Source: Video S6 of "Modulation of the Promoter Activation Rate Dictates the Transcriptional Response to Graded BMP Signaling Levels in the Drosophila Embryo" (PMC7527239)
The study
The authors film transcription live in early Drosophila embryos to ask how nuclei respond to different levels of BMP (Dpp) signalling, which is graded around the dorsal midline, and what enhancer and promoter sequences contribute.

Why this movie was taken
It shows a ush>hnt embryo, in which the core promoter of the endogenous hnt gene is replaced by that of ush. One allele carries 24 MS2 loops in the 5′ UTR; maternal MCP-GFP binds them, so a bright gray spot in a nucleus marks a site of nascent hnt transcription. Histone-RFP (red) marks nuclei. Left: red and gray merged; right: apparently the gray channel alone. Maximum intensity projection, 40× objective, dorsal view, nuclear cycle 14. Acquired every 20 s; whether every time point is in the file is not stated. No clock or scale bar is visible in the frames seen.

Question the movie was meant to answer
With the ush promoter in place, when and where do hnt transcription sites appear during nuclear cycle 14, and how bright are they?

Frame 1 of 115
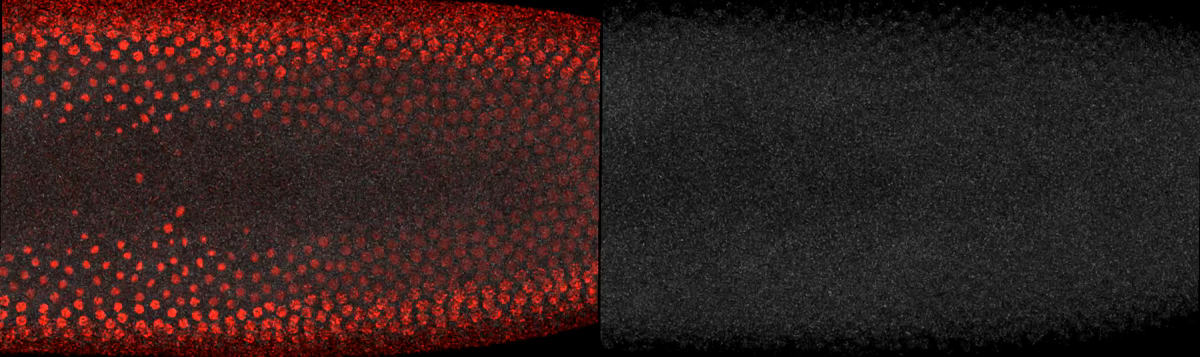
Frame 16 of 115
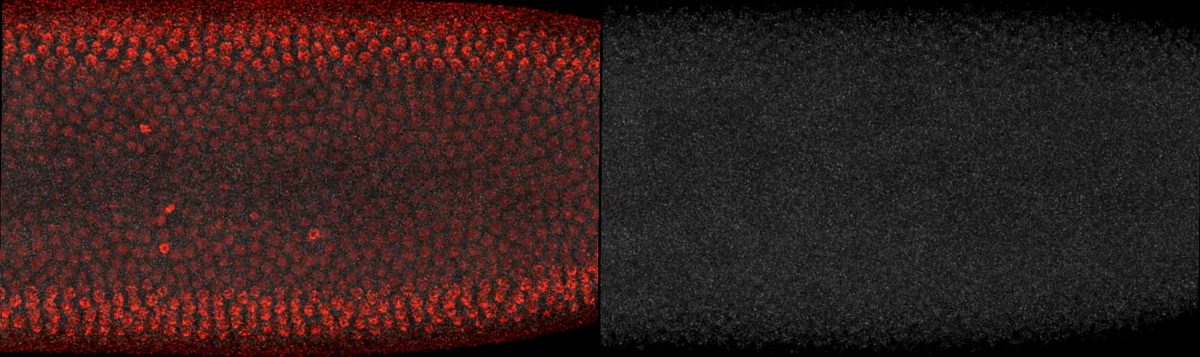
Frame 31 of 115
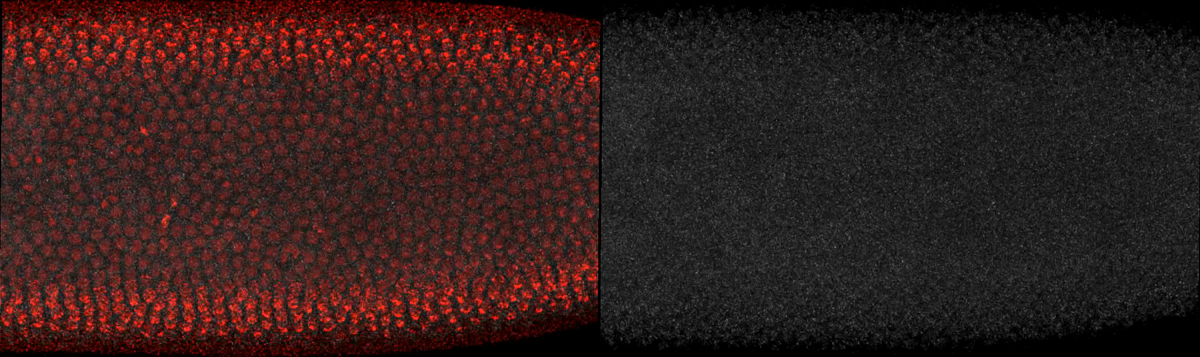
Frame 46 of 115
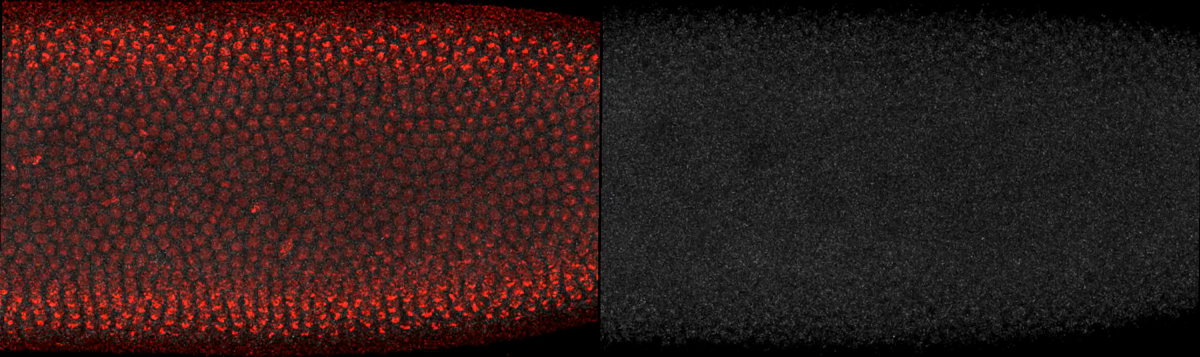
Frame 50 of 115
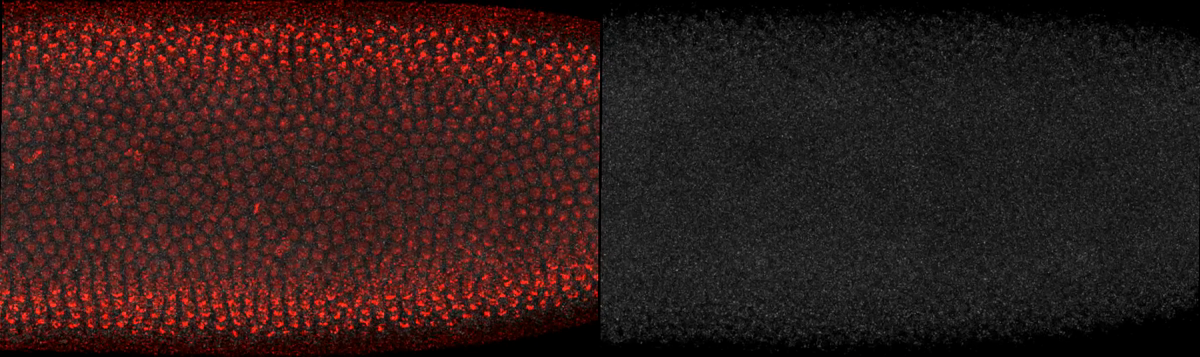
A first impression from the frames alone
Histone-bright bodies appear to underlie later vacancies in the nuclear lattice, favouring nuclei that fell from the surface layer. Seen: an irregular Histone-RFP body lies lateral to the midline in frames 40-53. At nearly the same place, the sheet has a small dark vacancy about one nucleus wide in frames 56-72, clearest in frames 69-72, with diffuse MCP-GFP continuing across it. Farther anterior, dark gaps in later frames (about 56-100) also seem to lie close to where the early bright bodies stood, allowing for drift. Established: damaged or badly divided syncytial nuclei are removed from the cortex and sink inward, leaving nucleus-free patches. Inference: at least some bodies are fallen surface nuclei. The notes preferred yolk nuclei, which would not be expected to match holes in the lattice. The match is by eye and could be chance.

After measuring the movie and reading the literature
Bright sunken nuclei near some surface-layer gaps
In one fly embryo, about 5 of 12 bright, condensed nuclei seen early in cycle 14 lie about one nucleus width from one of the seven largest later holes in the surface sheet, as expected if a few faulty nuclei dropped inward, a process already well described.

The first reader proposed that bright histone bodies lie under later holes in the nuclear sheet and so are fallen surface nuclei. The two tests that would decide this, depth and descent from a division, cannot be run: the file is a projection and begins after mitosis 13. A third, repetition, came out against it: 0 of 5 other movies show the pairing.

Within this embryo the bodies and the holes are real. There are 12 lasting bodies by a strict rule and 17 by a loose one, and seven holes of about one missing nucleus, six of which recur later. Their relation is near, not beneath. Within 12 px only 2 of 12 bodies match a large hole, no clear excess. Within 14 px, one nuclear spacing, 5 of 12 match, against 0.8 for shifted patterns and 0.9 for positions of ordinary nuclei. The loose set gives 4 of 17 and is marginal. Three bodies seen before the sheet could hide them all lie within 12 px of a hole, but two share one hole. Distances were explored after viewing, so these figures are suggestive only.

Histories support a few cases. One body appears among lattice nuclei at frames 4-5, fades by about 32, and a hole is seen near it by 33-36. Another precedes a hole that is there when the sheet comes into view. Two flank a third hole and fade before frame 50. That is 4 of 12 bodies at 3 of 7 holes. Against this, 7 of 12 bodies have no large hole within 14 px, one hole has no body near it, and another bright body near (276,85) fades with no clear hole.

The reader's main example is weak. At frames 51-52 and from 55 the projection changes: lateral signal halves while the midline holds. Some bodies blink out and back with it, and the cited one roughly follows. Its loss is not evidence of a fall, though a hole lies about 11 px away.

Ordinary fallout is the best account for those few bodies, about 65%; yolk nuclei probably explain others, as the deep cluster in mmc5 suggests. Falling, damage and sister identity are inferred, not seen.

The source paper does not discuss or plot this in the text searched, Figures 1, 7 and S7, or the supplements. PMC13197460 already reports low-frequency loss of single and sister nuclei in cycle 14, with gaps above subcortical nuclei. Nothing new remains beyond a caution for nuclear tracking.

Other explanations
1. Yolk nuclei that never sat at the surface: about 20% as the main account, and likely for some bodies. For: at frame 1 three bodies sit where the projection contains no sheet nuclei, so at another depth; mmc5 has a similar deep cluster; 7 of 12 bodies have no gap within 14 px. Against: 3 of 3 earliest bodies lie within 12 px of a gap (two events); one body appears among lattice nuclei.
2. Chance or viewing bias: about 15%. For: result depends on radius and detector, 2 of 12 at 12 px; dim bodies are seen more easily in spaces; gaps occur in 4 of 5 other movies. Against: 5 of 12 at 14 px under two different nulls.
3. Bodies push neighbours apart: not excluded while a body is present; less able to explain gaps that last to frames 93-97.
4. Display change makes the gaps: unlikely, as three gaps are visible before frame 51. It does explain when several bodies disappear, including probably the first reader's main example.

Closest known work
PMC13197460, opened, is the nearest: Histone-RFP embryos at 22-29 C lose cortical nuclei singly or as sister pairs after defective divisions, at low frequency at all temperatures, with most losses in interphase 14; in affected embryos small gaps coincide with subcortical nuclei. Same: few bodies, one-nucleus gaps, some bodies side by side, cycle 14. Different: that study has depth and traced divisions; this is one projected embryo of another genotype. Nothing is left as new.
Seen only as search openings, not opened: PMC3566930 (spontaneous mitotic defects with reduced maternal MOF), PMC10153138 (Bitesize prevents spindle collisions and fallout), PMC5374399 (nuclear tracking and ploidy). Chk2-dependent removal of damaged nuclei is from memory; the search did not return it.

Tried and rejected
Empty-circle size at each body: 7 of 14 tracks gave no value because the mapped position lay too near a nucleus; biased, dropped although its p values were low. 8 px limit: 1 of the top 6 and 2 of the top 20 gaps. 12 px limit: 2 of 12 bodies. Looser detection with longer tracks and 15 gaps: p=0.09-0.25. Reading loss of bodies at frame 55 as sinking: rejected, several return at 53-54. Gap origin in mmc2: the space is already there near frame 1 with no body seen. Matching mmc5 bodies to gaps: sheet above out of range.

